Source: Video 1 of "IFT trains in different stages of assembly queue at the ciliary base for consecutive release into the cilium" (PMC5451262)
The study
The authors tag IFT particle and motor proteins with fluorescent proteins in this green alga and use live imaging and photobleaching to study how IFT trains, large assemblies of IFT proteins and motors that carry proteins in cilia (flagella), are put together.

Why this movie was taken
It is part of the basic description of the tagged strains, without bleaching. The cell expresses NG-IFT54 (written IFT54-NG in the frames), the IFT-B protein IFT54 with a fluorescent tag, in an ift54 mutant that otherwise lacks flagella. The single grey channel shows this protein. Cells stick to the cover glass by their two flagella, so TIRF microscopy, which lights only a thin layer near the glass, can image inside them. Labels give approximate positions: tip1 at left and tip2 at right are the flagellar tips; CB in the middle is the cell body. Images were taken at 10 per second and play in real time; the timer shows mm:ss, from 00:00 to 00:27. No scale bar is visible.

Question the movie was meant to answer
Where is tagged IFT54 within the two flagella, and how does its distribution behave over time?

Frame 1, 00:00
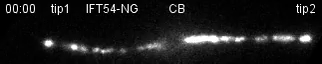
This cell moves IFT54 through both flagella in discrete IFT trains, assemblies of many IFT-A and IFT-B complexes that travel between the axonemal microtubules and the flagellar membrane. In Chlamydomonas, other work shows that trains assemble at the basal bodies, kinesin-2 carries them to the tip at about 2 µm/s with cargo such as tubulin, and they are remodelled there before dynein-2 returns them somewhat faster. Because this mutant lacks flagella without IFT54, its two long flagella indicate that the tagged protein works, so its signal should report functional IFT-B. The movie asks where that protein resides and how it moves.

At this moment IFT54 is unevenly distributed: spots and short streaks separated by dim gaps line each flagellum, as expected for trains rather than freely diffusing protein. Each tip holds a compact bright accumulation, fitting a turnaround site where IFT-B pauses. In flagellum 2, a long, intense streak lies nearest the cell body; it could be a large train, several trains entering closely together, or part of the basal pool. Only faint haze marks the cell body, perhaps because much of it lies beyond the TIRF layer, which may also contribute to flagellum 1 being dimmer. One frame cannot reveal direction.

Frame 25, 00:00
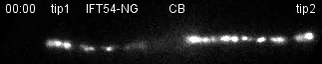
Both flagella already run IFT in two directions within the first second. In flagellum 1, a bright train advances into the tip accumulation while a dimmer one leaves it; they cross just behind the tip, so the compact tip spot becomes a two-lobed streak. This fits anterograde trains delivering IFT-B to the turnaround site and retrograde trains carrying it home.

In flagellum 2, the long streak beside the cell body splits. Its distal part moves tipward, opening a gap, while IFT54 stays bright at the base. The streak was therefore probably closely spaced trains, not one giant train; the basal remainder could be a following train or part of the pool. The leading part covers about a sixth of the visible flagellum, compatible with kinesin-2's speed if the flagellum is near its usual 10–12 µm.

Tip 2 stays bright as a distal streak merges with it and a return train starts out. That train covers about a fifth of the flagellum in roughly 0.6–0.7 s, faster than the outgoing ones, as expected of dynein-2; other work measured about 2.1 µm/s outward and 3.0 µm/s back (PMC5662288).

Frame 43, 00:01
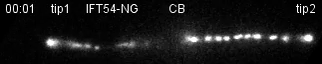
The return train that left tip 2 now meets outgoing trains. In the outer half of flagellum 2, this dimmer IFT54 runs cellward into a train moving tipward; they overlap as a single bright spot, then separate, each on its original course. In flagellum 1, a return train likewise passes a small outgoing one. Other work in Chlamydomonas places anterograde trains on B-tubules and retrograde trains on A-tubules (PMC11770126), which would let them pass without colliding.

The tipward train covers about a tenth of the flagellum in roughly 0.6 s, and the small train midway along flagellum 1 keeps a similar pace. Both fit kinesin-2 at about 2 µm/s if the flagella are of usual length.

IFT54 at both tips contracts from a streak to a compact spot, as arriving trains join the turnaround pool and returning ones move clear. IFT54 also persists at the base of flagellum 2 while discrete trains line the shaft beyond, consistent with a basal pool or closely spaced entries.

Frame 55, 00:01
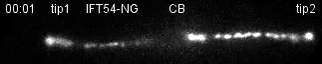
IFT54 builds up again at the base of flagellum 2 while a train moves off toward the tip. The bright basal spot lengthens outward over the interval and stays bright next to the cell body, so more IFT-B is entering or gathering there. The next train out travels about 8% of the flagellum in roughly 0.4 s, still compatible with kinesin-2. Other work shows that IFT proteins pool at the basal bodies for train assembly.

The return train from tip 2 is now midway along the shaft. It crosses further outgoing trains there, merging with each into a brief bright spot before reappearing on the cellward side, and has not yet reached the base; so this train cannot account for the basal lengthening.

In flagellum 1, trains in the outer half close up on the tip, forming a tapered streak, while a following group moves tipward across the gap behind them and a return train heads the other way. Tip 2 keeps its compact pool, with a dim patch just behind it whose direction is unclear.

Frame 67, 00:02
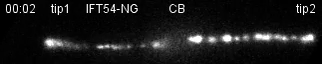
The base of flagellum 2 releases an IFT54 train outward. The outer part of the basal streak separates and moves tipward by about 6% of the flagellum in roughly 0.4 s, while the innermost IFT54 stays bright. The earlier lengthening was therefore trains entering close together, and the persistent spot still fits a basal pool or closely spaced entries feeding successive trains.

Farther out, two bright trains advance together toward tip 2. Behind them, the return train from tip 2 runs on into the inner half and meets oncoming trains; together they form one brighter spot, with dimmer IFT54 emerging ahead. This is another of its bidirectional encounters.

In flagellum 1, the midshaft group continues tipward while IFT54 brightens near the cell body. A return train that has crossed most of that flagellum leads into this patch, which itself shifts cellward as it brightens, so returning IFT-B is the likely source, although a changed position within the TIRF layer could contribute. Tip 2 broadens again, probably as another train joins its turnaround pool.

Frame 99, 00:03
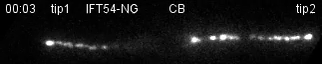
A bright IFT54 return train completes its journey along flagellum 2. It started from tip 2 in the movie's first half second and reaches the base about 2.5–3 s later, at roughly 3 µm/s if the flagellum is of usual length, as expected of dynein-2. On the inner shaft it overlaps first a faint outgoing train, then a brighter one from the base, and each emerges on course. At the second overlap IFT54 peaks as one spot, but the outgoing train keeps its pace of about 4% of the flagellum per 0.2 s, so passing seems not to stall either.

As the returning IFT54 merges into the base, a second train leaves about half a second behind the first, and the base stays bright. This second train was already emerging before the merger, so it was probably loaded from protein already there.

In flagellum 1, the midshaft group closes toward the tip pool, which compacts. The patch near the cell body shifts cellward and fades, consistent with a return, but that flagellum's whole inner half dims into haze, so lifting from the TIRF layer could also explain the missing trains.

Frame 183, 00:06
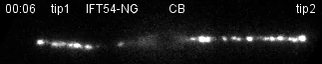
The base of flagellum 2 releases IFT54 in bursts. Its bright streak breaks into dimmer beads moving tipward, leaving the base weak for about half a second. IFT54 then brightens there again, and by 00:06 another intense train is pulling away. This changes my picture of a persistently bright basal pool: much of that signal was probably trains entering close together, while the pool itself may lie above the TIRF layer.

Flagellum 1 is loading too. IFT54 emerges from haze near the cell body and sharpens into distinct trains as it moves tipward, so the missing inner trains reflected limited TIRF reach, not halted IFT. Dim return trains cross the dark stretch between them.

From late in second 4, the cell shifts toward tip 1 by 5–8% of a flagellum. Tip 1 moves first; tip 2 lags, so the tips draw slightly apart, then follows with a small step just before 00:06. Stage drift would move both equally, so the cell is probably gliding with flagellum 1 in the lead, which other work attributes to dynein-2 pulling on membrane proteins stuck to the glass (PMC3679542). Transport continues throughout, and both tips keep their turnaround pools.

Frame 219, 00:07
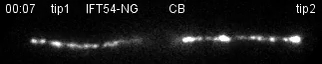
The base of flagellum 2 has launched an unusually IFT54-rich train, and it stays intact as it travels outward. Its two lobes separate and then close up again, so it is probably two closely following trains, with oncoming ones perhaps overlapping them briefly. It covers about a fifth of the flagellum in roughly 1.2 s after allowing for the cell's own shift, matching kinesin-2. Behind it the base first holds only dim beads, then brightens into a new streak. That supports bursty entry, although returning IFT54 may contribute.

Flagellum 1 refills: a lone train crosses the earlier midshaft gap while IFT54 emerges from haze behind it, leaving a nearly continuous line of trains. An outer train closes on tip 1 at a similar pace, giving two beads there. Tip 2 lengthens, then compacts and brightens as distal IFT54 joins the turnaround pool.

Both tips shift steadily toward tip 1 by another 4–5% of a flagellum, as expected of continued gliding, and transport continues throughout.

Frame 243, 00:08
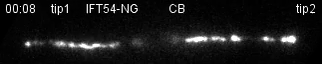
The unusually bright train in flagellum 2 now looks less exceptional. As it moves tipward it sheds IFT54 patches on its cell-body side, one of which drifts cellward, and it ends as a smaller, compact spot. Returning trains passing it probably caused part of the brightness and breadth I credited to cargo. It advances about 14% of the flagellum in roughly 0.8 s after allowing for the cell's shift, so these encounters still do not slow it.

The base keeps loading: its streak lengthens outward as IFT54 stays bright beside the cell body. At tip 2, an outer train joins the turnaround pool and another cluster follows.

In flagellum 1, the inner group advances at a matching pace, leaving only haze near the cell body. That could be a pause in entry or poor TIRF reach. The second bead at tip 1 merges into the pool, which then compacts.

Both tips shift another 4–5% toward tip 1, consistent with continued gliding.

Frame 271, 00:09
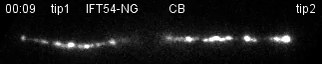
A returning IFT54 train crosses the leading outgoing train in flagellum 2. A patch separates cellward from the cluster behind tip 2, overlaps the bright train, emerges on its cell-body side and reaches the next outgoing group. It is faster than the outgoing train, which covers about 15% of the flagellum in roughly 0.9 s after allowing for the cell's shift. The rest of that cluster closes on tip 2's compacting pool, while the base sends out another distinct train with more IFT54 behind it.

In flagellum 1, the haze near the cell body sharpens into a train moving tipward at a similar pace, so poor TIRF reach explains it better than paused entry. Tip 1 dims, perhaps through departing IFT-B or slight lifting, as the outer trains approach.

Both tips shift another 3–4%, and tip 1 also swings sideways, bowing flagellum 1, while IFT54 lingers in its outer third at a spot that keeps its place on the glass as the tip moves on. Uniform stage drift explains neither, so the cell itself is moving, probably gliding. In other work, return trains held by glass-bound membrane glycoprotein give dynein-2 its grip (PMC3679542); this lingering IFT54 could be such trains, or simply closer contact.

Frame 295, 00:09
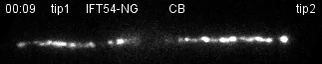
IFT54 starts back from tip 2 as a distinct return train. The broad streak at this tip sheds a patch on its cell-body side, leaving the turnaround pool compact and isolated. The patch meets the leading outgoing train, merges with it into one broad spot, and dimmer IFT54 then appears behind that train. This is probably another passing event, although a small outgoing train ahead of the leader blurs identities. A following train advances about 15% of the flagellum in roughly 0.8 s, so outward transport keeps its pace. The base now emits only weak beads and dims beside the cell body, a lull consistent with bursty entry.

In flagellum 1, the innermost train moves tipward at a similar rate, and another sharpens from the haze behind it.

Flagellum 1 also straightens as tip 1 swings back, mostly in one quick step. The tip nearly vanishes during that step and is visible again within about 0.2 s, before any train could refill it, so it probably lifted off the glass and recoiled when an adhesion slipped. Much of its recent dimming may therefore be lifting. IFT continues through it, while the shift toward tip 1 slows to about 2%.

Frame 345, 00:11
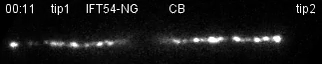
The base of flagellum 2 comes out of its lull: IFT54 first appears as haze beside the cell body, then sharpens into a new streak behind the trains already on their way. Farther out, two trains keep their spacing and each advances about 30% of the flagellum in roughly 1.7 s after allowing for the cell's shift, still a kinesin-2 pace. Between them, IFT54 briefly forms an almost continuous streak before a gap reopens, probably as returning protein crosses. Tip 2 broadens as an outer train joins its pool, then compacts.

Tip 1 regains its signal in two stages. It first brightens before any train reaches it, as expected if the tip settles back onto the glass; it then brightens further to a compact spot as outer trains merge with it, so arrivals probably replenish the pool too. Haze near the cell body again resolves into outgoing trains.

Both tips move another 5–7% toward tip 1, perhaps 0.35–0.5 µm/s. Biflagellate cells in other work glided at about 0.9 µm/s and single-flagellum cells at about 1.5 µm/s (PMC3679542), so opposing pull or adhesion from flagellum 2 may be slowing this one.

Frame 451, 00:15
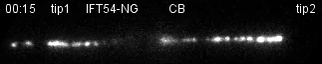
The base of flagellum 2 delivers a burst of IFT54, then a weaker supply. Early on, trains form an almost continuous bright streak along its inner part, which then breaks into beads. A bright train can be followed outward over half the flagellum in about 3 s, a kinesin-2 pace, to the cluster behind tip 2. Later entries look smaller and dimmer, until IFT54 brightens diffusely beside the cell body, perhaps the next trains forming or entering, still partly above the TIRF layer.

IFT54 also lingers at fixed places: two spots in flagellum 1, one about a third of the way in from the tip and one midshaft, and two in flagellum 2 keep roughly 1.5–3.5 times the signal of their flanks even between passing trains. They are probably trains held where the membrane sticks to the glass, as other work found in gliding cells (PMC3679542), though closer glass contact would also brighten them.

Tip 2 stays bright, whereas tip 1 loses nearly half its IFT54 within about a second, as a return train leaves it cellward, and stays weak. The inner part of flagellum 1 also thins to haze.

The shift toward tip 1 has stopped while transport continues, so IFT does not depend on whole-cell movement.

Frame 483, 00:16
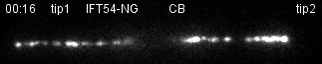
The diffuse IFT54 beside the cell body at the base of flagellum 2 resolves into one large train. It condenses into a compact spot, then moves outward as an intense, slightly elongated assembly, covering about 16% of the flagellum in 0.9 s after allowing for the cell's shift, again a kinesin-2 pace. Only faint haze stays behind, so the earlier brightening was mainly a train entering. The train brightens as it leaves, perhaps from rising into better illumination and overlapping smaller or returning trains rather than gaining IFT-B.

The bright IFT54 that had lingered in the outer half of flagellum 1 breaks up, and a return train runs cellward from there, either freed from that spot or passing through it. A bead joins the weakened tip 1 pool while inner haze sharpens into new trains. At tip 2, IFT54 separates into two spots, the tip pool and a patch behind it, before arriving trains bridge them again.

Both tips now shift about 3–5% toward tip 2, so the movement has reversed. In gliding cells elsewhere, movement stopped when held trains resumed travel (PMC3679542); release in flagellum 1 may similarly have let dynein-2's pull in flagellum 2 prevail.

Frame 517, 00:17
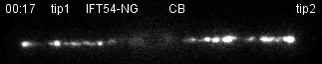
The large IFT54 train in flagellum 2 passes returning IFT54 and keeps going, covering about a quarter of the flagellum in 1.1 s after allowing for the cell's shift. A bead ahead runs cellward at perhaps 3 µm/s, as expected of dynein-2, and merges with it into one long streak. Two beads then trail the large train at its own pace, so they are probably newly loaded outgoing trains rather than the returned bead. The large train stays intense once these separate, so overlap alone cannot explain its brightness; it is IFT54-rich or several tightly spaced trains.

Near tip 2, the long streak resolves into a compact turnaround pool and a separate cluster. The cluster nearly keeps its place on the glass while the tip moves away, so the gap opens because the flagellum slides past it. It is probably IFT54 held at an adhesion, where dynein-2 could pull the cell toward this tip (PMC3679542), though closer glass contact is possible.

Tip 1's pool recovers as the outer beads join it, supporting replenishment by arriving trains. An inner train in flagellum 1 moves tipward at kinesin-2 pace.

Both tips shift another 5% toward tip 2, which against a stationary cluster is gliding rather than stage drift.

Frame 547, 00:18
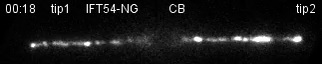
The large IFT54 train in flagellum 2 meets more returning protein, then reaches the cluster held behind tip 2. A bead ahead of it runs cellward and merges first. A small outer part of the cluster goes on to join the turnaround pool, but the main part stays almost in place on the glass as the flagellum slides past, so it lies ever farther from the tip until the train runs into it, making one long streak with a gap on its tipward side. The train still advances about 20% of the flagellum in 1 s after allowing for the cell's shift, and its two followers keep pace behind it, so the encounters do not slow it.

At the base, dim IFT54 condenses into a compact new train that leaves at similar speed.

In flagellum 1, two trains move tipward at kinesin-2 pace, and another emerges from haze. The outer one breaks into dimmer beads, possibly as returning trains separate from it, and tip 1 dims before it joins the pool.

Both tips move 5–7% toward tip 2, perhaps 0.6–0.8 µm/s. This faster glide, past IFT54 that stays put, fits dynein-2 pulling from held trains in flagellum 2, though nothing here reports force.

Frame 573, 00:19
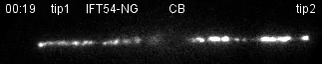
The large IFT54 train passes through the cluster held on the glass and comes out on its tipward side. The combined streak resolves into two lobes: the outer one, the train, runs on toward tip 2, while the inner one keeps its place on the glass and marks the cluster, with trailing trains closing up behind. So part of the streak's brightness was held IFT54, not train.

Tip 2's turnaround pool meanwhile releases a distinct return train. The lengthened pool sheds a bead on its cell-body side and becomes compact; the bead moves cellward at roughly 3 µm/s, as expected of dynein-2, and merges with the large train.

The newest bright train from the base also merges with an apparent oncoming bead, yet advances about 15% of the flagellum in 0.9 s after allowing for the cell's shift. Another train closes up behind it and a third leaves the base, so entry is in a busy phase.

In flagellum 1, a bead joins tip 1's pool, which then compacts. A brighter train breaks into beads but continues tipward at kinesin-2 pace.

Both tips shift another 5–6% toward tip 2, and the glide does not disturb IFT.

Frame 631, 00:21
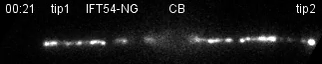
The large IFT54 train reaches flagellum 2's turnaround site, followed by smaller ones. It joins the tip pool within about 0.6 s, and its followers arrive as separate beads over the next half second or so, so several closely spaced trains made up the group. Tip 2, which had dimmed and shrunk, regains a bright compact spot. The cluster held on the glass farther back weakens as later trains pass through it.

After the arrivals, a series of dim return trains sets out from tip 2 into the emptied flagellum just behind it. One group of outgoing trains thus seems to come home as several small ones; other work shows anterograde trains splitting and mixing at the tip before retrograde trains form (PMC5662288).

Behind them, two bright trains advance about 35–38% of the flagellum in 1.9 s after allowing for the cell's shift, a kinesin-2 pace. The base follows with weaker beads before brightening again.

Tip 1 lengthens as an outer train closes in, while gaps open farther back along flagellum 1.

The shift toward tip 2 slows, mostly after the first 0.6 s, to about 4–5% overall. Tip 2 also flicks sideways, possibly because its adhesion loosened.

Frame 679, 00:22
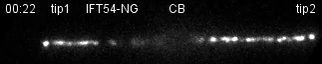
The turnaround pool at tip 2 now loses IFT54. Dim trains continue to run cellward from it into the dark stretch behind the tip and merge with the oncoming cluster, and the pool shrinks to a smaller, compact spot as incoming trains close on it. Departure in many small return trains is the likely reason for the loss, although slight lifting could also dim the tip.

In flagellum 2, a long streak resolves into separate trains. Its leading group advances about a quarter of the flagellum in 1.6 s, roughly kinesin-2 pace, and at least one new bead leaves the base behind it. The cluster that had stayed put on the glass has faded, leaving mostly moving trains.

In flagellum 1, a train emerging from haze advances at about 2 µm/s if flagella are of usual length. Outer trains crowd into a nearly continuous line behind tip 1, whose pool compacts and brightens.

The shift toward tip 2 has stopped, as the held IFT54 fades, while tip 2 swings back sideways, consistent with elastic recoil. IFT continues without a glide.

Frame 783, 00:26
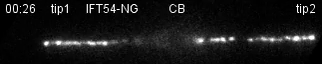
IFT54 makes most of an outbound trip in view. A train leaving the inner part of flagellum 2 can be followed to just behind tip 2, covering about 64% of the flagellum in 3.5 s. In flagellum 1, one travels outward at nearly the same pace and nears tip 1, while an earlier train joins its pool. Both fit kinesin-2 at about 2 µm/s if the flagella are of usual length.

A return train can be followed too: it leaves the outer part of flagellum 2, crosses the outgoing trains and reaches the base by about 25.5 s, clearly faster than they are and without visibly slowing them.

The base of flagellum 2 loads unevenly: once a bright train has left by about 23 s, the base fades to haze, then brightens and sends out more. That pause appears to travel outward as the midshaft gap now separating the two groups, so bursty entry sets the train spacing.

Flagellum 1 fills into a nearly continuous line of trains. Both turnaround pools persist while the tips hold position, again showing that IFT continues without gliding.

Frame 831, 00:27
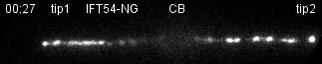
The inner part of flagellum 2 sends out a bright IFT54 train, followed only by dim protein. The train covers about 28% of the flagellum in 1.6 s, a kinesin-2 pace if length is usual. A bulge on its tipward side gives way to a cellward tail, probably returning IFT54 passing through, but a dim follower could explain the tail. Two trains ahead keep a similar pace; dimmer IFT54 fills the gap ahead of them, then it reopens.

At tip 2, the incoming streak collapses into one intense spot with a dark gap behind it, as expected when trains join the turnaround pool.

In flagellum 1, the inner edge of the bright line barely moves although beads within it change, so the edge probably marks where the flagellum enters the TIRF layer, not where loading stops.

The tips scarcely shift. Across the movie, IFT54 resides mainly in moving trains and persistent but fluctuating tip pools; basal pools remain poorly resolved.

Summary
This cell runs continuous two-way IFT in both flagella. Trains containing IFT54 leave the base, travel out at a steady pace, join a pool at the tip and return. Outgoing trains cover about 18% of the visible flagellum per second and return trains about 30%. Motors were not labelled, but if the flagella are of usual length this is about 2 and 3 µm/s, as expected of kinesin-2 and dynein-2. One return train in flagellum 2 can be followed from near tip 2 to the base in the first 3 s, and one outgoing train over 64% of that flagellum in 3.5 s (about 22–26 s). Return trains repeatedly crossed outgoing ones without visibly slowing them.

Entry was bursty: the base of flagellum 2 alternated between intense trains (0, 6–7, 16 s) and lulls (9, 23–24 s). A large group of trains left at 15–16 s and reached tip 2 from about 19.5 s, refilling its pool, which then sent out several dim return trains. The cell glided toward tip 1 (about 5–11 s), paused, then glided toward tip 2 (about 15–20 s). Meanwhile some IFT54 stayed put relative to the glass. Transport continued throughout.

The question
The movie answers this largely. Tagged IFT54 lies along both flagella as discrete moving trains, with an accumulation at each tip. Its distribution is rearranged within seconds: at 00:00 a long streak fills the base of flagellum 2, at 00:03 it has given way to separate trains, and at 00:27 the base is dim while trains and gaps occupy the shaft. Tip pools persist but fluctuate; tip 1 is bright at 00:11 and about half as bright at 00:13, after a return train leaves. Both directions of movement are clear once trains are followed over a second or more. A third population lingers for seconds at fixed places, either held trains or stretches closest to the glass. A basal pool is unresolved, since the cell body and flagellar bases lie partly beyond the TIRF layer; it needs imaging at the level of the basal bodies.

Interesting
1. Entry at flagellum 2's base is bursty, and a lull near 23 s appears to travel outward as a midshaft gap. Trains may be released irregularly from a limited assembly site. I am fairly confident of the bursts but not of their cause. Many flagella, with a basal-body marker imaged in a deeper plane, could relate release to the local IFT54 pool.

2. IFT54 lingers at spots that stay put on the glass as the cell moves: in flagellum 1 while it leads, then behind tip 2 (about 14–21 s), where the patch stays within about 5% of a flagellar length while the tip moves on by a quarter. The flagellum 1 patch breaks up just as the glide reverses. In other work, return trains held by glass-bound membrane glycoprotein let dynein-2 pull the cell (PMC3679542), and these patches may be such trains. Confidence is high that the cell glides rather than drifts, moderate for held trains, because closer glass contact also brightens IFT54, and low for cause. Tagging dynein-2 and the adhesion protein together, or inhibiting dynein-2, would test it.

3. The tip pools fluctuate separately: tip 1 weakens around 12–15 s while tip 2 stays bright. Each may reflect its own arrivals and departures, but lifting matters too: at about 9.6 s tip 1 nearly vanished as it swung sideways, then reappeared before any train arrived. Confidence is moderate. A uniform membrane or axoneme marker would correct for height; photobleaching a tip would measure dwell time.

